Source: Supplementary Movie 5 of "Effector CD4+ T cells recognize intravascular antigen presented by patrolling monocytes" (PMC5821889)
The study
The authors use intravital multiphoton microscopy of glomeruli, the capillary tufts of the kidney, in living anaesthetised mice, to ask how CD4+ T cells might meet antigen inside blood vessels. T cells recognise antigen on MHC class II (MHCII), so the authors also look at cells that carry MHCII.

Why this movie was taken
It is a baseline recording from an untreated, uninflamed MHCII-EGFP mouse, in which EGFP is fused to MHCII. Green marks any cell expressing MHCII, whether inside or outside the vessels; it does not tell cell types apart. Blue is Qtracker 655, which labels the vasculature. The kidney had been made hydronephrotic by tying its ureter about 12 weeks earlier. There is a single panel, opening with a title card. Z-stacks about 150 µm deep (6 µm steps) were taken every 30 s in most experiments. The printed clock (h:mm:ss) ends at 0:42:00; real duration is 42 min. Scale bar 10 µm.

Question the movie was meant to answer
Are MHCII-expressing cells seen within the glomerular capillaries without inflammation, and if so, how do they behave over time?

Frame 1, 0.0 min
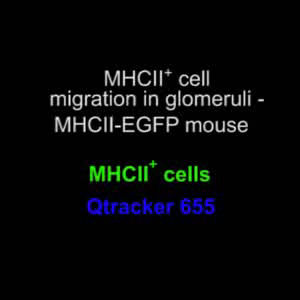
The glomerulus is a tuft of looping capillaries fed by an afferent arteriole and drained by an efferent one. Its fenestrated endothelium, basement membrane and podocytes filter plasma, while mesangial cells hold the loops together. Blood normally carries leukocytes through these narrow loops in seconds, but work in other mouse glomeruli shows that some neutrophils and monocytes stop and crawl along the endothelium for minutes even without inflammation. CD4+ T cells respond only to peptide displayed on MHCII, so recognising antigen inside the vessel would require an MHCII-bearing cell that stays within reach.

Here EGFP fused to MHCII reports such cells, which could be monocytes, dendritic cells, B cells, macrophages or possibly endothelium, and Qtracker outlines the perfused lumen. A cell lying within that lumen and shifting along it would suggest intravascular patrolling; a fixed, branched cell outside it would suggest an interstitial resident. Ureter ligation thins the kidney so that glomeruli can be imaged, but it also injures the tubules and interstitium, so "uninflamed" probably applies better to the tuft than to its surroundings.

This opening frame is only a title card. It shows no tissue, so the baseline number, position and motion of MHCII+ cells remain unknown.

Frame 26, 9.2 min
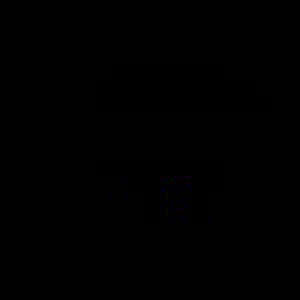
The state of the glomerulus still cannot be read here: the title card has been cut to black, and no perfused capillary loop or MHCII-EGFP cell is in view. The faint speckle that brightening brings out follows the blocks of the vanished lettering, so it is compression residue and not dim cells.

The darkness therefore says nothing about whether MHCII+ cells are absent or blood flow has stopped. In a living tuft, Qtracker in the plasma should light up the lumen whether or not any MHCII+ cell is present, so its absence fits a gap before the recording begins. The 9.2 min label comes from the frame number and no printed clock is visible, so these minutes probably do not represent elapsed time in the kidney and should not be counted as a period without cells. The baseline remains open.

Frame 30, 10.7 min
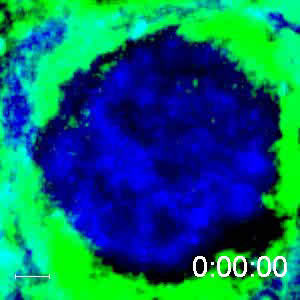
The glomerulus is perfused: Qtracker fills a tuft about 70 µm across, brighter where capillary loops lie. The dimmer patches between them probably hold mesangium and podocytes, or loops out of focus. The dark rim, widest on one side, fits Bowman's space. Its darkness suggests that the filtration barrier is holding back the large, coated Qtracker particles.

Outside the tuft, signal in the MHCII-EGFP channel is intense and almost continuous. Interstitial dendritic cells and macrophages may contribute, as may injured tubular epithelium expressing MHCII, but tubular autofluorescence and saturation prevent counting cells there. Within the tuft there are only sparse, weak specks, with a small cluster near one edge. Most are about 1–3 µm, smaller than a leukocyte, so they could be parts of MHCII+ cells, autofluorescent granules or noise.

The printed clock reads 0:00:00, confirming that the dark gap preceded the recording. Whether any speck is an intravascular cell depends on whether it persists or moves.

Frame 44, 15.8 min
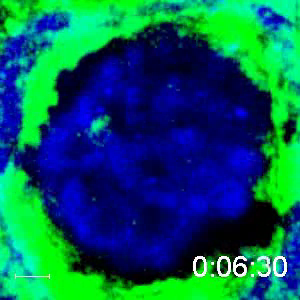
An MHCII+ cell remains in the uninflamed tuft for minutes and moves through it, which weakens the noise explanation for the edge cluster. By 0:03:00 part of that cluster resolves into a ring, as expected if MHCII-EGFP lies around a dark nucleus. By 0:06:30 the cell is brighter and roughly 6 by 9 µm, a leukocyte's size, so it has probably come further into the imaged volume or changed shape.

It stays almost in place until 0:03:00, then shifts about 6 µm deeper into the tuft, against a slight tissue drift, so it is moving itself. At about 2 µm/min, far slower than blood flow, it is probably adhering and crawling. A patrolling monocyte is a good candidate, but the reporter cannot identify it, and overlap with Qtracker suggests, without proving, that it is intraluminal.

A second ring appears only at 0:03:00, perhaps a cell briefly passing. The weak speck across the tuft mostly follows the drift and fades.

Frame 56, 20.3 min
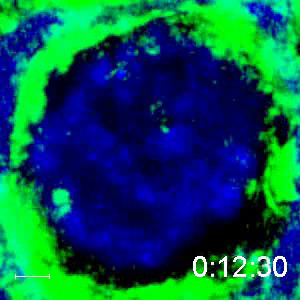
The MHCII+ cell crawls steadily through the uninflamed tuft, covering about 25 µm in 6 min along the side nearest Bowman's space. A fixed speck nearby moves only about 3 µm with the tissue, so the cell is travelling by itself. Its speed, about 4 µm/min, is roughly double the earlier estimate, with slightly shorter steps at the end.

The cell changes from a ragged crescent to a ring at 0:08:30, then a bright knob trailing a dimmer ring at 0:09:30, stretches to about 13 µm at 0:10:00, and is more compact by 0:12:30. This fits a leukocyte deforming its cytoplasm around its nucleus, probably as it adheres and pulls itself along a capillary wall. A second overlapping cell could also explain the knob. The path stays over Qtracker signal, but so does almost the whole tuft, so the overlap gives only weak support for intravascular patrolling.

Weak MHCII+ fragments appear centrally at 0:11:00, where none lay before, and remain there to 0:12:30. They are probably parts of another cell just in focus. A partial ring near the tuft edge at 0:12:30 may be another, but the rim also changes there, so a focal shift could have revealed it.

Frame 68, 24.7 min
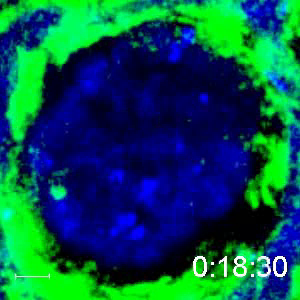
The MHCII+ cell carries on about 5 µm along its path until 0:14:30, then stops advancing. It turns slightly inward by 0:15:30 and retreats about 8 µm, ending within roughly 4 µm of where it was at 0:12:30. Blood flow alone would not readily produce so slow a reversal, at about 2–3 µm/min, so the cell is probably still adherent and probing the capillary wall. A resident cell shifting locally remains possible.

The cell breaks into a ragged patch at 0:13:30, rounds into a ring about 9 µm wide at 0:15:30, stretches into an open crescent at 0:16:30, then contracts to a bright knob with faint fragments. The single ring favours one deforming cell over two overlapping ones, though tilting through the focal plane could contribute.

The weak central fragments hold position, draw together into a body about 4–5 µm across at 0:18:00, and are gone by 0:18:30. They have therefore marked one spot for about 7 min, as a second adherent cell partly out of focus would, before it left or sank from view. Compact Qtracker-bright spots become more frequent from 0:17:30, are most abundant at 0:18:30, and change position between frames; they are probably tracer aggregates or tracer-laden cells carried by continuing flow.

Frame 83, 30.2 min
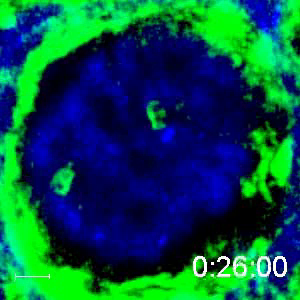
A second clearly resolved MHCII+ cell joins the first in the uninflamed tuft, so MHCII+ cells at baseline are sparse but not limited to one. No cell is visible at this central site at 0:23:30. At 0:24:00 an open crescent about 5 by 8 µm is there; it closes to a ring by 0:25:30 and is about 6 by 9 µm at 0:26:00, having moved less than 2 µm. Its appearance within 30 s, with no visible path from the tuft edge, fits a leukocyte delivered by blood and then adhering. However, it lies within about 2 µm of where weak central fragments sat until 0:18:00, so the same cell may have come back into focus, or this may be a spot where cells tend to stop. A speck about 10 µm away was already present at 0:23:00, so it need not be a process of this cell.

The first cell stays within about 4 µm for 7.5 min, switching between compact knob, open crescent and ring. It has probably paused while still remodelling its cytoskeleton, since passive lodging would not readily explain the repeated shape changes. Earlier crawling followed by this pause suggests intermittent patrolling.

Extravascular MHCII+ strands beside the tuft keep their general arrangement. Qtracker-bright spots are fewer than at 0:18:30 but still change position, consistent with continuing flow.

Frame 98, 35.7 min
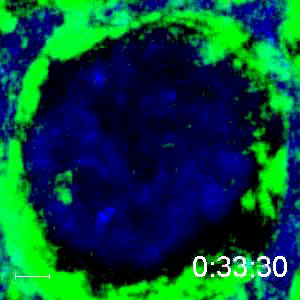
The two MHCII+ cells now behave differently: one stays for many minutes while the other is a shorter visitor. The first has held within about 3 µm since 0:18:30, still changing from knob to ragged ring to two lobes by 0:33:30. Such a long stop with continued reshaping suggests firm adhesion and active probing, perhaps giving a passing CD4+ T cell longer to make contact. In other uninflamed mouse glomeruli, monocytes stay about 17 min on average and neutrophils about 3.5 min [PMC10909409], so this stay fits a monocyte better, without identifying it.

The central cell lengthens to about 12 µm at 0:27:00, is missing only at 0:28:30, and is back at almost the same spot as a full-sized ring at 0:29:00. The first cell also looks smaller at 0:28:30, so the tissue probably dipped out of focus briefly. The central cell then shrinks to faint fragments at 0:31:00 and is gone at 0:31:30, after about 7 min. At 0:32:00 alone, a compact round cell about 5–6 µm across sits some 11 µm away. To be the same cell it would have had to move several times faster than the first cell crawled, so it may instead be another making a stop of less than a minute; the sampling cannot decide.

The extravascular strands and rim also change outline by 0:33:30, so a depth shift may contribute to these disappearances.

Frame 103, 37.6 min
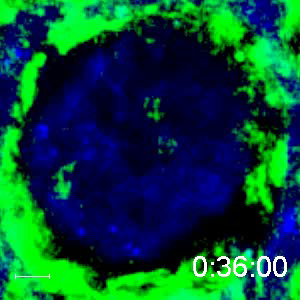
The first MHCII+ cell is still holding its place in the tuft, about 17 min into its pause, and keeps reshaping without advancing. It passes from an open ring at 0:34:00 to a ring with a bright knob at 0:34:30 to 0:35:00, then by 0:36:00 stretches to about 11–12 µm with a thin extension pointing inward. Its brightest part shifts only 1–2 µm, so the extension is probably a probing protrusion, not yet a resumed crawl.

Weak central MHCII+ signals are intermittent: two appear at 0:34:00, one remains at 0:34:30, none is clear at 0:35:00 to 0:35:30, and two return at 0:36:00. The upper one, a partial ring, returns within about 5 µm and by 0:36:00 overlies the site the central cell held until 0:31:00. This favours a cell lingering just above or below focus, or a site where cells repeatedly stop; separate brief visitors remain possible.

MHCII+ material reaches over the Qtracker-filled tuft edge at 0:35:00 but is gone 30 s later, while neighbouring strands also change outline, so tissue movement is likelier than entry. Qtracker-bright spots still relocate between frames, consistent with continuing flow.

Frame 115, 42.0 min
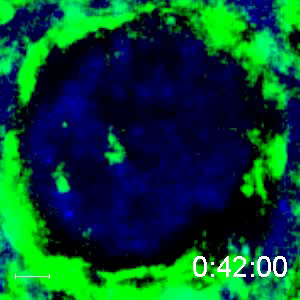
Another MHCII+ cell settles in the uninflamed tuft while the first keeps holding its place. About 12 µm inward from the first, a small fragment shows at 0:37:00, is unclear at 0:38:00, then grows into a ring by 0:40:00 and a pointed body about 6 by 11 µm by 0:42:00. It probably rose into focus or spread as it adhered. After allowing for tissue drift it shifts about 4 µm inward in the last 3 min, so any crawl is slow, near 1–2 µm/min. The weak central signals coexist with it at 0:37:00 and fade by 0:39:00, so it is probably a separate cell.

Across the tuft, a bright MHCII+ body lies just inside the edge at 0:38:30 and has almost gone 30 s later. It may be a passing cell, but extravascular strands keep shifting at that edge, so tissue movement could also have exposed it.

The first cell's inward extension shortens without an advance, supporting a probing protrusion. Its pause now exceeds 23 min, with repeated reshaping.

At baseline, then, sparse MHCII+ cells linger, crawl intermittently or visit briefly in the perfused tuft. An intravascular position is likely but not proven by overlap with Qtracker. Long stays could help CD4+ T cells find antigen, but no T cell or antigen presentation is shown here.

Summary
The glomerulus carries blood through capillary loops whose walls filter plasma. Qtracker fills the tuft, while Bowman's space stays dark, as expected if the barrier retains it. A few MHCII+ cells interrupt this traffic by staying for minutes. One is a faint cluster near the tuft edge at 0:00:00 and a recognisable ring by 0:03:00. It crawls about 25 µm between 0:06:30 and 0:12:30, goes a little further until 0:14:30, backs up by 0:18:30, then holds within about 3 µm until 0:42:00. It keeps changing between knob, ring and lobed forms, so it is probably adherent and actively probing. A central site holds weak fragments from 0:11:00 to 0:18:00, a clear second cell from 0:24:00 to about 0:31:00, missing in one frame, and weak signals again after 0:34:00. Another cell resolves from 0:37:00 and is about 6 by 11 µm at 0:42:00. Moving Qtracker-bright spots suggest that flow continues. Beyond the tuft, the strong MHCII-EGFP signal probably mixes interstitial leukocytes, injured tubules and autofluorescence.

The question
Partly answered. MHCII+ cells are clearly present within the uninflamed tuft: one resolves from 0:03:00 and stays to 0:42:00 (see 0:18:30, 0:33:30 and 0:42:00), and others appear at 0:24:00–0:31:00 and 0:37:00–0:42:00. They are sparse. The longest-staying one crawls at about 4 µm/min and then pauses for over 23 min while reshaping; others stay about 7 min or show for a single time point (0:03:00, 0:32:00). A position inside capillaries is likely, because the first cell crawls and the central cell appears within 30 s far from the tuft edge. Overlap with Qtracker adds little, since tracer fills nearly the whole tuft, and a mesangial position or another depth is not excluded. One glomerulus gives no population rate. Hydronephrosis may alter the baseline, but a companion recording of an intact kidney also shows MHCII+ cells staying for minutes in glomeruli, and other work found comparable leukocyte trafficking in the two preparations [PMC10909409]. Cell identity and antigen presentation are not shown.

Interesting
First, the longest-staying cell switches from crawling to a long stop while still reshaping. It may have met a local adhesive or chemical cue, or be a monocyte surveying endothelium. I am confident of the pause, but not of the cause. In other uninflamed glomeruli, blocking β2 or α4 integrins alone did not reduce patrolling monocytes, whereas blocking both did, and Mac-1 blockade shortened their stay [PMC5742122]. Combined and Mac-1 blockade with monocyte reporters would test whether this stop depends on them.

Second, MHCII+ signal returns to one central site at 0:11:00–0:18:00, 0:24:00–0:31:00 and 0:36:00, within a few micrometres after allowing for drift. The capillary there may favour arrest, or one cell may be moving in and out of focus. I am confident of the shared position only. Following every depth of the stack, and mapping stopping sites across many glomeruli against randomised positions, would test it.

Third, Qtracker brightness in the tuft falls by more than half between 0:00:00 and 0:42:00. The tracer may be clearing or being taken up by phagocytes, but the extravascular MHCII-EGFP signal also shrinks, so bleaching or a focal change probably contributes. Compact Qtracker-bright spots peak at 0:18:30 and recur to the end; they could be aggregates or tracer-laden cells. I am confident of the changes only. Blood sampling, a second plasma dye and phagocyte labels would separate these explanations.

